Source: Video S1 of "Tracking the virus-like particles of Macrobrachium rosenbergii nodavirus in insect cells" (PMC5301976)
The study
The authors make virus-like particles (VLPs) from the capsid protein of a prawn nodavirus, produced in E. coli, add them to cultured Sf9 insect cells (Spodoptera frugiperda), and study how the particles interact with the cells and where they go, using microscopy, cell fractionation, inhibitors and deletion mutants.

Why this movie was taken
It is the live-imaging part, with full-length capsid VLPs and no inhibitor. VLPs carry fluorescein (green); nuclei are stained with NucBlue (blue); the two channels are overlaid in one panel. Cells were held with VLPs for 1 h at 4 °C, then 30 min at room temperature, before filming on an Olympus IX81-DSU spinning-disk system. One image was taken every 30 s, stated as for 1 h, and compiled into about 25 s of video; no clock is printed, and only about 94 of the file's 756 frames are distinct. Scale bar 5 µm. The authors added white and red arrows around the central cell to mark places to watch. Black side bars are not data.

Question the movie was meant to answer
How do the position, shape and brightness of the green VLP signal in and around a living Sf9 cell behave over time?

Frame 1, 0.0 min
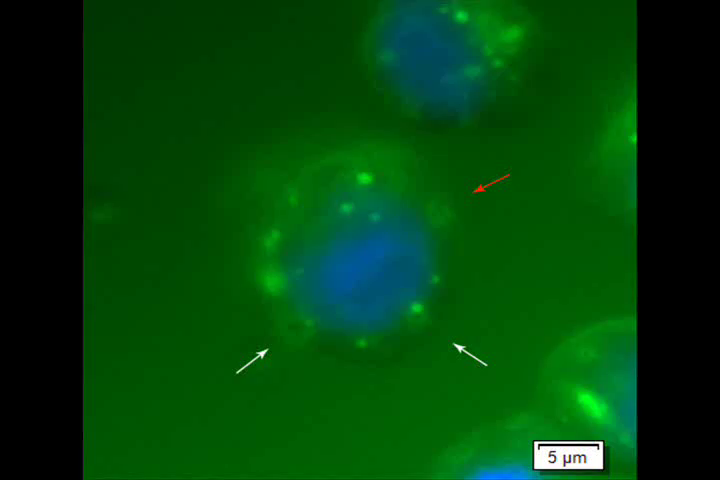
This system is an insect cell meeting a viral shell that carries no viral genome. The prawn nodavirus capsid protein self-assembles into particles roughly 30 nm across, which can bind and enter cells but cannot replicate, although such shells do package nucleic acid from the cell that made them (PMC5437026). Cells usually take in such cargo by wrapping it in membrane and passing the vesicles to endosomes, which acidify and move along the cytoskeleton. At 4 °C particles can attach while endocytosis is nearly halted. The 30 min at room temperature released that block, so uptake has probably begun, and the movie tests where the VLP signal goes next.

The central Sf9 cell has a large, intact nucleus, with VLP signal concentrated in about ten discrete spots, mostly in the thin cytoplasm around it. The smallest are 0.6 to 0.8 µm wide, which may be only image blur, so their width does not count particles; the large cluster on the left, about 3 µm wide, probably holds many, on the membrane or in vesicles. Two or three spots overlap the nucleus but could lie above or below it. A faint haze outlines the cytoplasm, with a dim rounded patch near the red arrow. Neighbouring cells also carry spots, so binding is general. Because fluorescein dims in acid, later fading could mean endosome acidification, bleaching or focus drift rather than particle loss.

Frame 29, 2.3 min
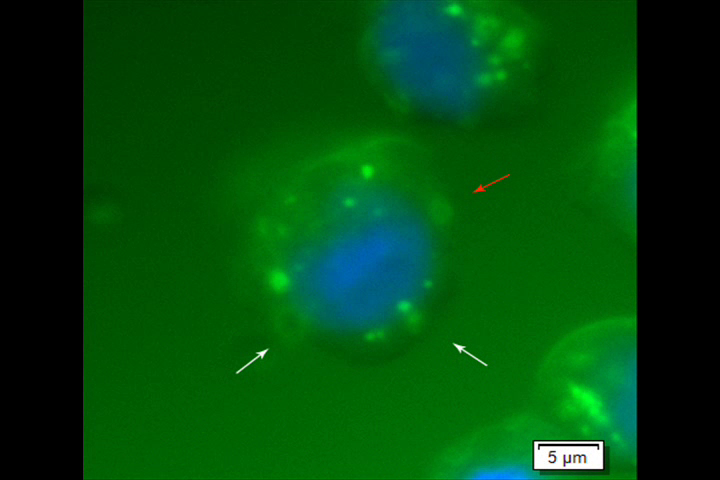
The Sf9 cell is keeping its VLP clusters and slowly rearranging them. Most spots can still be matched, but they shift by about 0.5 to 1 µm in differing directions: the one above the nucleus moves outward, while those at the lower right move inward along the nuclear edge. Stage drift alone would move them together, so individual movement or a change in cell shape must contribute. Endosomes could move this way, but so could clusters on a shifting membrane. The picture changes only about every 1.1 min on this clock (30 s if the stated interval is right), so these are net displacements over long gaps; they are far below typical motor speeds, but short runs would be missed.

The paired spot on the left separates into two dimmer ones, and the single spot below the nucleus is now two; fission is possible, but so is a neighbour entering focus. The large left cluster sharpens and the upper cell outline changes, so focus probably shifted too. Near the red arrow the rounded patch is clearer, perhaps a larger vesicle or a VLP body out of focus, and by the left white arrow a faint ring surrounds a dark centre, resembling a vacuole.

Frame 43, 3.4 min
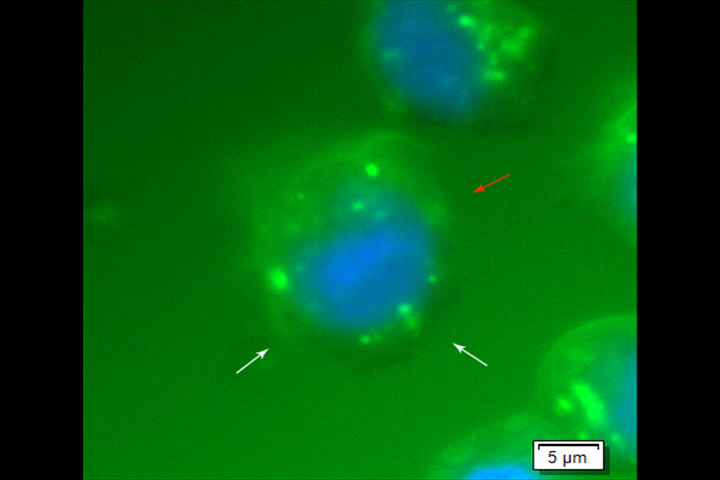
The Sf9 cell still holds its VLP clusters and shifts them by less than 1 µm, with no sign of spots converging on the nucleus. The spots above and to the upper left of the nucleus move about 0.4 to 0.9 µm the same way, while the large left cluster barely moves and the pair below the nucleus shifts slightly the opposite way. Such partly shared movement suggests deforming or slightly rolling cytoplasm carrying the spots, rather than each being hauled independently by motors.

The upper cell edge now bulges in a thin-rimmed dome, perhaps a bleb, supporting a shape change. Near the red arrow the rounded patch blurs, and the ring by the left white arrow loses definition, so neither is yet established as a vesicle or vacuole.

Neighbouring cells regroup their spots too, including one now distinct beside the lower-right cell's elongated mass. Background and nuclear stain brighten together, so the brighter signal cannot be read as more VLP uptake.

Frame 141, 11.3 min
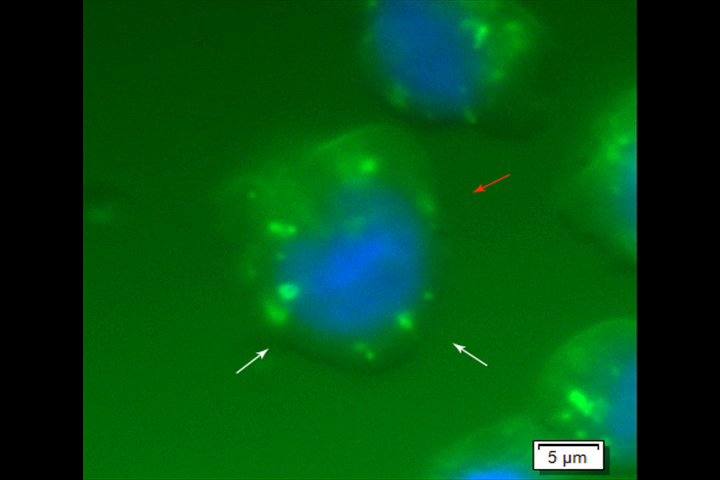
The Sf9 cell rearranges its VLPs while several blurred bodies sharpen into compact ones, mostly after about 8 min. Beside the left white arrow, the faint ring is about 2.5 µm wide at 6.8 to 7.9 min, fills in by 9.0 min, then shrinks into a smaller, brighter patch by 11.3 min. A collapsing vacuole could do this, but so could one VLP body coming into focus, because a defocused body can appear as a ring, then a disc, then a spot. The patch near the red arrow also passes through a ring at 5.6 min and then condenses, so rolling or a focus change is the simpler reading and a vacuole is not established. The large left cluster shifts about 1 µm to the nuclear edge and shows a dimmer centre, as if hollow or starting to leave focus.

One spot moves on its own: by 5.6 min the spot over the nucleus jumps about 1.5 µm inward between two pictures while its neighbour barely moves, then returns about 0.8 µm, and later drifts inward and fades. A short motor-driven run is possible. To the left of the nucleus, two spots brighten and close from about 1.9 to 1.4 µm without merging. In the neighbour above, the right-hand cluster begins to blur as spots at the lower edge appear, so the focus change involves more than one cell. Neither nuclear entry nor VLP loss is shown.

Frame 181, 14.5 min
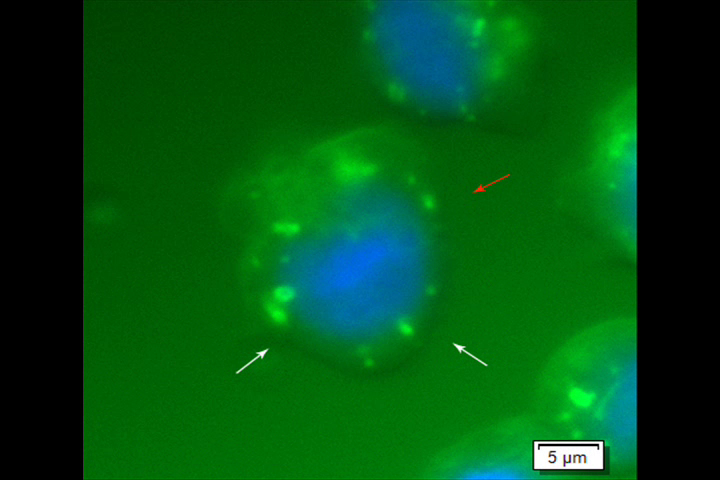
The Sf9 cell keeps its VLPs around the nucleus while different bodies move in and out of focus. The left cluster at the nuclear edge now shows a clearer dim centre inside a bright rim about 1.5 µm across, while the patch below it sharpens, brightens and nearly touches it. VLPs lining a swollen endosome would fit the rim, but a compact body starting to leave focus would look the same. The sharpening of a neighbour does not decide between them, because the two may lie at different heights. They remain distinct, so they may be docked and no fusion is shown.

Elsewhere, the spot above the nucleus spreads into a dimmer patch about 3 µm wide, while near the red arrow a haze resolves by 12.4 min into a compact spot with a smaller one beside it. These opposite changes suggest the cell is tilting or rolling through the focal plane, rather than dispersing VLPs in one place and gathering them in another. The spot over the nucleus is now only a faint blur, and the nucleus gains no clear VLP spots.

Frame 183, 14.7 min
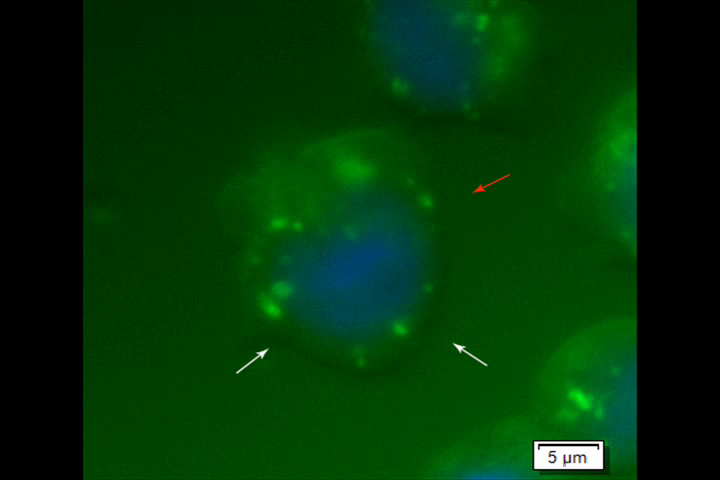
The Sf9 cell draws apart two VLP bodies that had been touching, and keeps the rest around the nucleus. The bar at the upper left of the nucleus already had two lobes about 1.3 µm apart; between one picture and the next they become a larger and a smaller spot about 1.6 µm apart. Since this bar earlier formed from two approaching spots, the simplest reading is two compartments that touched or overlapped and moved apart without fusing; fission remains possible.

The pair by the left white arrow shifts about 0.4 to 0.5 µm up the cell's flank as the lowest spots slide left, suggesting slight rolling. The neighbour above shifts differently, so stage drift alone cannot explain it. The rimmed compartment now looks evenly filled while the patch beside it stays defined, as expected for a hollow endosome cut nearer its cap or for a body blurring as it leaves focus.

Background, nuclear stain and VLP signal all dim together, so the fading shows neither acidification nor VLP loss.

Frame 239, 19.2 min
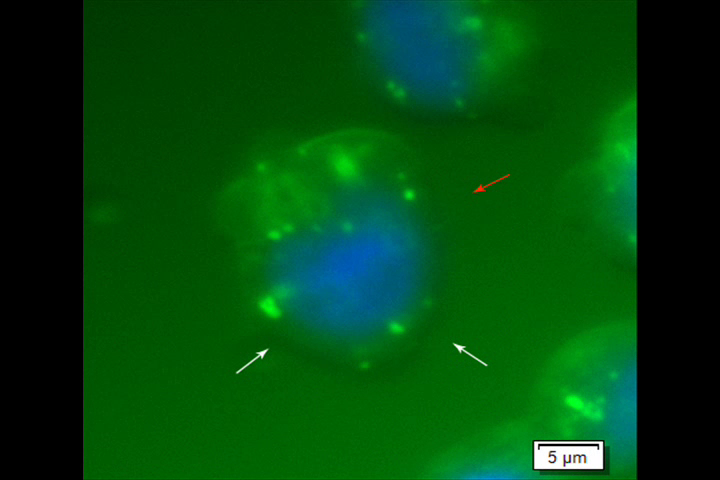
The Sf9 cell moves one VLP compartment much farther than its surroundings, a good candidate for individual transport. In the step to 19.2 min, the bright spot on the red-arrow side of the nucleus shifts about 1.2 µm inward and becomes rounder, while its small partner moves about 0.4 µm and most other spots less than 0.3 µm. Rolling alone would not single it out, so an endosome pulled by a motor is plausible, though the body was elongated before, and one part leaving focus as another enters remains possible.

The compartment at the left nuclear edge blurs by 16.9 min and stays dim when the overall signal later brightens, while the patch beside it stays bright. Its dim centre came just before this blur, so leaving focus fits both best; acid quenching is possible, and fusion is unproven. Meanwhile, small spots become distinct in the upper-left cytoplasm and at the dome's base, probably coming into focus, and one beside the large patch appears only at 18.1 min, passing through quickly or briefly in focus. A spot over the nucleus also becomes clear again by 16.9 min, close to where the earlier one faded, so that one probably left focus rather than being lost. The nucleus shows no broader VLP accumulation.

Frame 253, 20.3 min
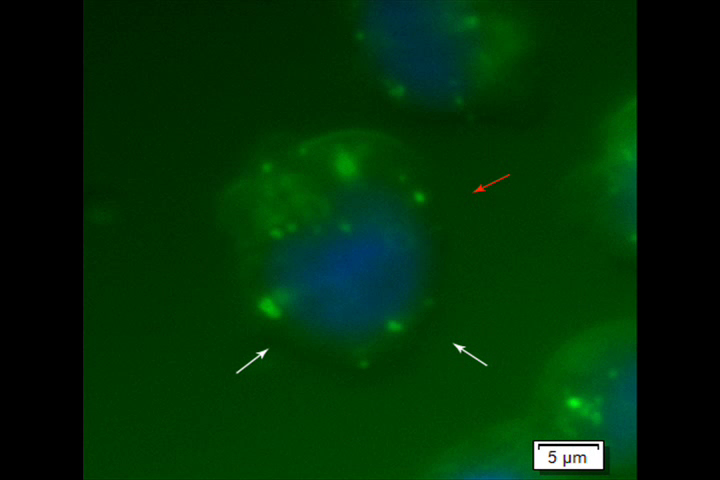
The Sf9 cell sends the VLP compartment on the red-arrow side back outward, undoing most of its inward shift. It moves about 0.9 µm toward the cell edge while its small partner and the large patch above the nucleus shift only about 0.1 to 0.2 µm, so rolling still does not explain it well. Vesicles carrying opposing motors reverse often (PMC10662051), and this may resemble that. The return supports individual back-and-forth movement, not sustained delivery toward the nucleus; spots exchanging in focus remain possible.

The spot at the upper left moves about 0.4 µm inward, but the bright patch at the left nuclear edge stays put. Over the red-arrow side of the nucleus, a faint VLP ring about 2.5 µm wide now stands out. It could be a large vesicle or a bright body well out of focus, and it may lie above or below the nucleus, so it does not show entry. In the lower-right neighbour, the elongated VLP mass resolves into one compact bright spot beside several dimmer ones, probably clustered compartments seen more clearly as glare falls. Background and nuclear stain dim along with the VLPs, so the fading does not show acidification or loss.

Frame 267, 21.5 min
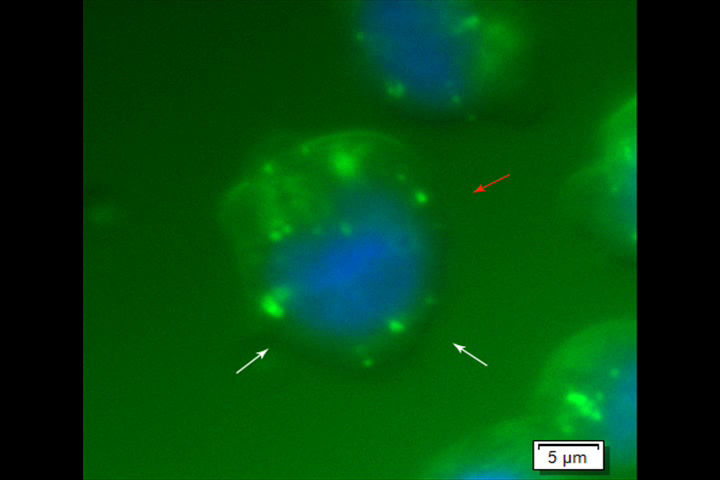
The Sf9 cell holds its VLP compartments almost in place, a quiet interval after the back-and-forth movement. The red-arrow spot stays near the edge, shifting only about 0.2 µm, and the patch at the left nuclear edge and the lowest spots move about 0.3 µm the same way, so slight cell drift or rolling is enough to explain them. At the upper left of the nucleus, the two closest spots narrow their gap from about 1.4 to 1.0 µm but remain distinct, consistent with compartments that approach and part without merging.

The upper-left flank now shows a curved rim around a dim region 3 to 4 µm wide, which could be a bleb or large vacuole; it was fainter before, so its formation is not shown. In the lower-right neighbour, the bright spot and its companions again form one bar as the overall signal rises, which fits clustered compartments that glare or focus blends together. Background and nuclear stain brighten too, giving no evidence of new uptake.

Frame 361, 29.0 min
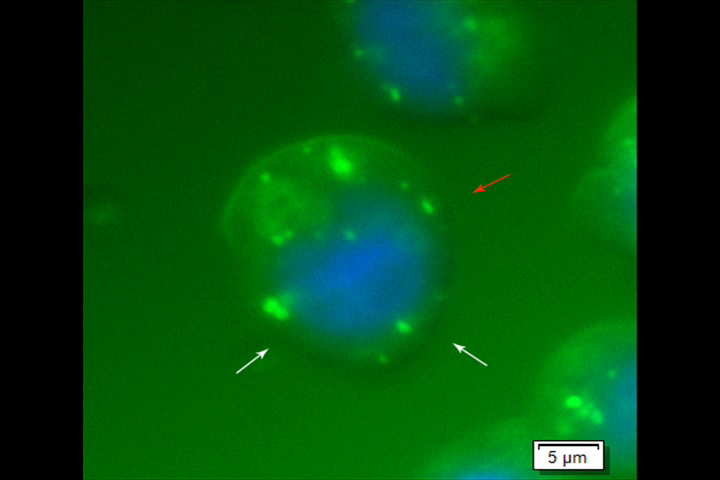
The Sf9 cell smooths its surface while carrying most VLP compartments along passively. The curved rim on the upper-left flank and the dome above lose the notch between them, and by 27.7 to 29.0 min form one continuous arc. This favours a bleb or broad surface bulge over a large vacuole there; cortical tension pulling the edge smooth is a likely cause, though rolling could also bring a rounder profile into focus.

The red-arrow spot and its small partner shift about 0.7 to 0.9 µm together along the edge, and the nucleus and several other spots shift about 0.5 µm similarly, so this is mostly cell movement. The lowest spot is an exception: of the two there, only one stays clear by 22.7 min, about 1 µm away, so transport or focus exchange are both possible.

The patch above the nucleus becomes compact and the one at the left nuclear edge shows two lobes, suggesting tightly packed compartments. The nucleus still gains no VLP signal.

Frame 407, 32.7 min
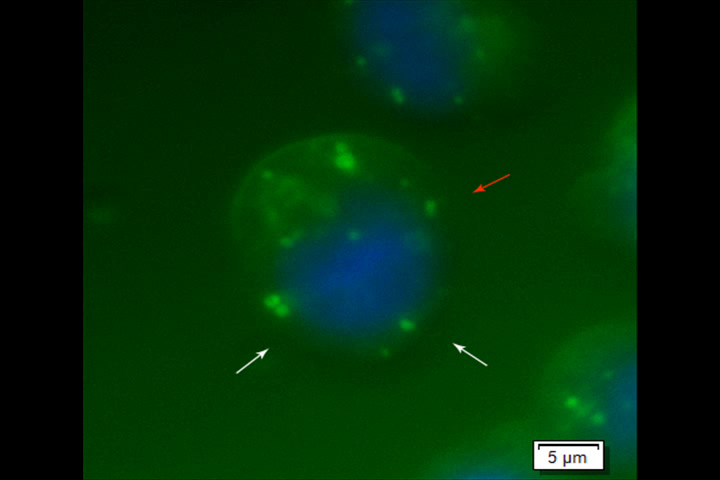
The Sf9 cell keeps its largest VLP bodies in place, and they now look like tight groups of smaller compartments. The patch above the nucleus keeps a notch that shows even when the overall signal is bright, and becomes a small outer spot beside a larger one. The body at the left nuclear edge resolves into two lobes. Lower saturation as background and nuclear stain dim makes such detail easier to see, so docked endosomes or VLP aggregates fit better than new fission, and loss of VLPs is not shown.

The lower part of the upper-left flank draws in by about 0.3 to 0.4 µm while the rim nearer the dome stays still. The spot pair beneath it moves about 0.6 µm the same way, while the red-arrow spot shifts only about 0.2 µm. Slight flattening of the bulge, probably by cortical tension, or rolling could carry them. Inside the flank, the hazy cytoplasm surrounds darker gaps, which could be vacuoles excluding the signal or spaces between VLP bodies lying out of focus. The lowest spot moves about 0.6 µm inward, but the nucleus shows no accumulation.

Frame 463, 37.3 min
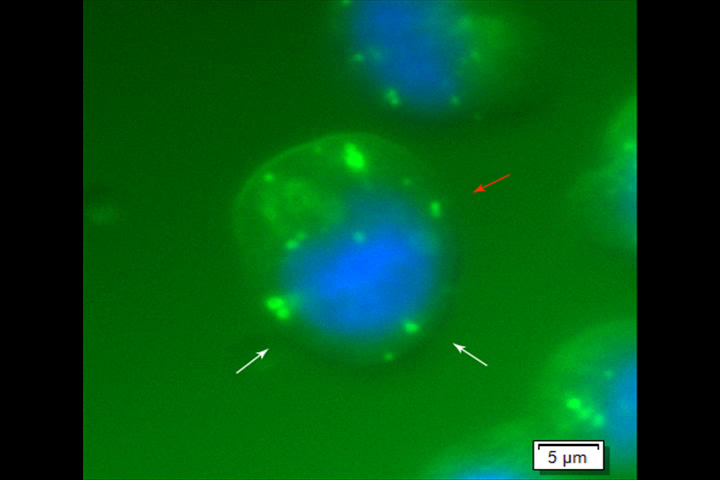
The Sf9 cell keeps its VLP compartments in the same arrangement and carries most of them along as it slowly shifts or rolls. From 32.7 to 37.3 min, the spot over the nucleus, the red-arrow spot and the lower spots move about 0.3 to 0.4 µm in broadly the same direction, while spots in the neighbour above move the opposite way, so stage drift cannot explain it. The cluster above the nucleus moves about 0.8 µm along the rim, mostly after 35.7 min. Uneven rolling or a deforming cortex could explain this extra movement, without requiring motor transport.

The flank rim draws in by about 0.2 to 0.4 µm and straightens beside the dome, consistent with cortical reshaping. The faint ring over the red-arrow side of the nucleus has lost its dim centre and is now a soft disc, as expected if it is a compact VLP body approaching focus; a vesicle cut nearer its cap is the alternative. Beneath the flank, hazy bodies 1.5 to 2 µm wide become clearer by 35 min, then blend into a mottled patch by 37.3 min under the brighter signal. The VLP signal, nuclear stain and background brighten together at the end, so neither fresh uptake nor nuclear entry is shown.

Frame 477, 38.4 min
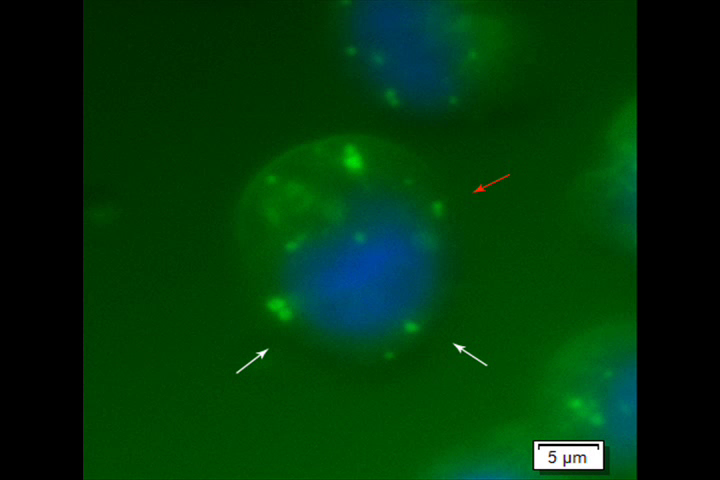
The Sf9 cell holds its VLP compartments almost still while its upper-left flank tightens a little. The lower part of the rim there draws in by about 0.3 to 0.4 µm, less toward the dome, and the small spot just beneath it moves inward by about 0.2 to 0.3 µm. The cluster above the nucleus, the two-lobed body at the left nuclear edge and the lower spots shift by 0.2 µm or less. A local pull by the cortex therefore fits better than whole-cell rolling, though a slight focus change could also move the apparent edge.

The mottled patch under the flank again separates into hazy bodies with darker gaps, so the blending at 37.3 min was probably glare or focus rather than vesicle fusion. In the neighbour above, one spot moves about 0.8 µm outward while those at its lower edge stay put, which suggests individual transport or focus exchange. VLP signal, nuclear stain and background all dim together, so neither quenching nor VLP loss is shown.

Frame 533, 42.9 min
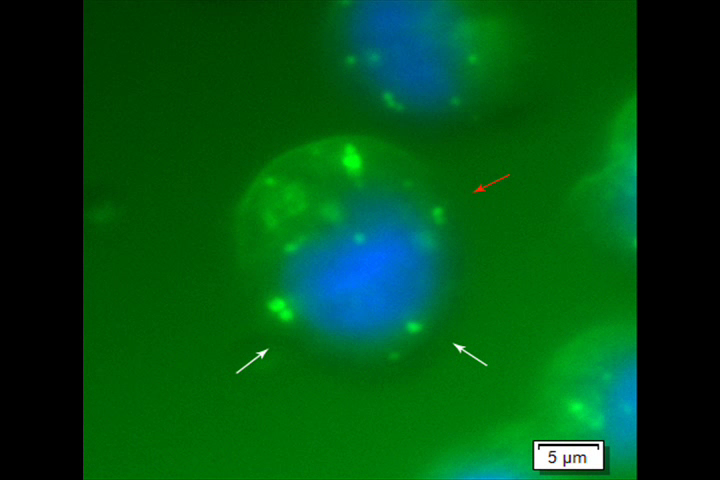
The Sf9 cell keeps its main VLP compartments nearly fixed while hazy material under the upper-left flank resolves into rounded bodies. By 40.6 min, before the late overall brightening, one looks like a broken ring about 3 µm wide around a dimmer centre, and a body about 1.5 µm wide stands out beside the nucleus. Their persistence through 42.9 min shows they are real bodies rather than glare. A broken ring could be small endosomes grouped round a vacuole, or VLP bodies still short of focus, as suggested by the ring over the nucleus that filled in earlier; a vesicle with VLPs at its membrane is not established. Their formation is not shown.

The cluster above the nucleus and the two-lobed body at its left edge move about 0.1 µm or less, but the red-arrow spot slides about 0.5 µm along the cell edge and shows a second lobe, suggesting local movement. In the neighbour above, a flank spot shifts about 0.8 µm and its companions less, so transport or uneven rolling is possible. Nuclear stain and background brighten too, giving no evidence of fresh uptake.

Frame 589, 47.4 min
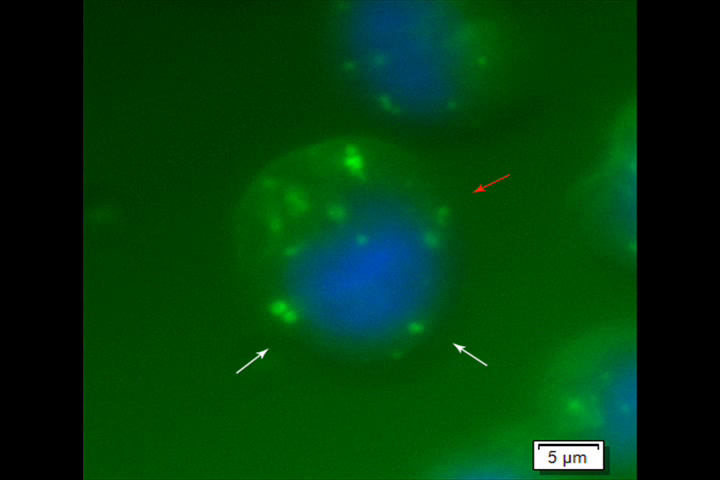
The Sf9 cell keeps its main VLP compartments in place, while several hazy bodies become compact together. Under the upper-left flank, the broken ring gives way from about 45.2 min to a compact patch and a smaller spot with a dark gap between them, which favours VLP bodies grouped in the cytoplasm over a single large vesicle. At the nuclear edge near the red arrow, the disc that began as a ring over the nucleus is now a compact spot, its peak clearly higher than at 42.9 min.

That body has moved about 2 µm outward since 22.6 min, while the nucleus moved about 1 µm the same way. A body at a different height, carried into focus as the cell rolls, fits both the sharpening and the extra movement better than VLP packing or a vesicle shrinking. The spot over the nucleus and the two-lobed body move about 0.2 to 0.3 µm in broadly the same direction, while the flank rim blurs, which also fits rolling.

VLP signal, background and nuclear stain rise together near 44 min, then fall, so neither uptake nor acid quenching is shown. The nucleus still gains no VLP accumulation.

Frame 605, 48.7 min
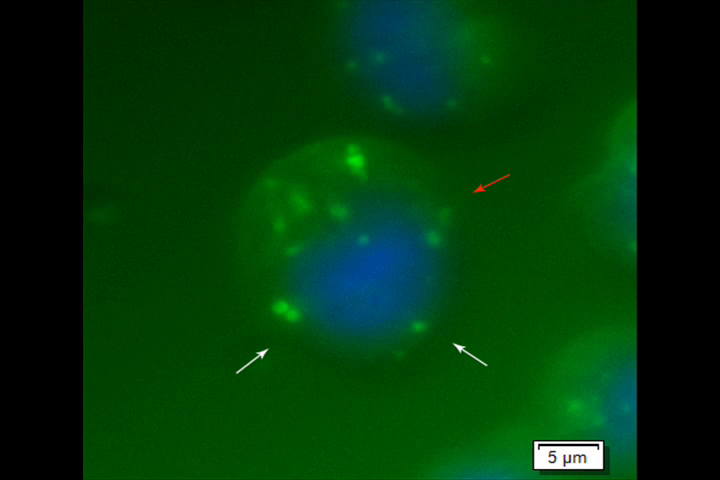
The Sf9 cell holds its VLP compartments in a nearly fixed arrangement and carries them along together. The cluster above the nucleus, the two-lobed body at its left edge, the spot over it and the lower spots all shift only about 0.2 µm in the same direction. The bright spot in the lower-right neighbour barely moves, so slight drift or rolling of this cell fits better than whole-stage drift or motor transport. The two lobes at the left nuclear edge stay distinct, again consistent with docked compartments that have not fused.

The bodies under the upper-left flank keep their places around darker gaps, which supports grouped endosomes. The outer red-arrow spot fades more than the one beside the nucleus, which stays compact. Leaving focus is the likeliest cause, though acid quenching cannot be excluded for a single spot. Nuclear stain and background dim too, so the general fading shows no VLP loss, and the nucleus gains no VLP signal.

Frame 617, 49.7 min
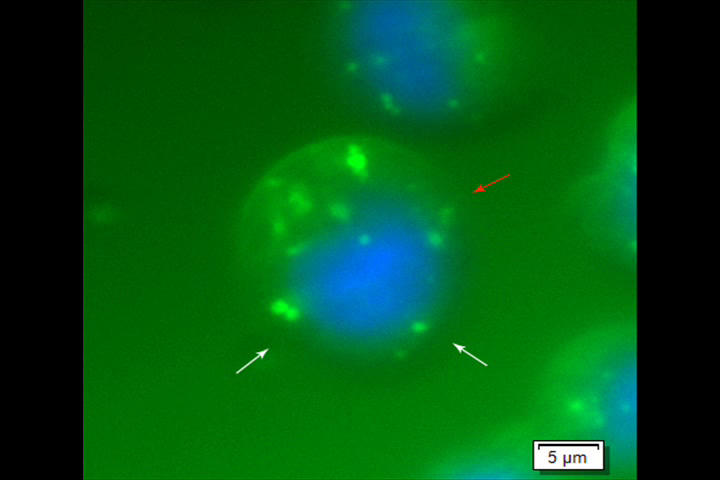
The Sf9 cell keeps its VLP compartments parked for this minute. The cluster above the nucleus, the two-lobed body at its left edge, the spot over it and the lower spots all stay within about 0.2 µm, and the bodies under the upper-left flank hold their places around the same darker gaps. Such stillness fits endosomes that are tethered or crowded in the cytoplasm, with no motor run resolved at this sampling.

The two lobes at the left nuclear edge look more joined only because they are brighter, so fusion is not shown. Nuclear stain and background brighten as well, which argues against fresh uptake. The outer red-arrow spot looks brighter only with the whole picture; allowing for that, it stays as faint as at 48.7 min. Leaving focus is still the likeliest cause, because the spot beside the nucleus sharpened as this one faded, but acid quenching or VLP loss there cannot be ruled out.

In the neighbour above, the right-flank spot moves about 0.4 to 0.5 µm inward while spots at the lower edge barely shift, so local transport or uneven rolling is possible. The elongated body at that lower edge separates into small spots, probably clustered compartments coming into focus.

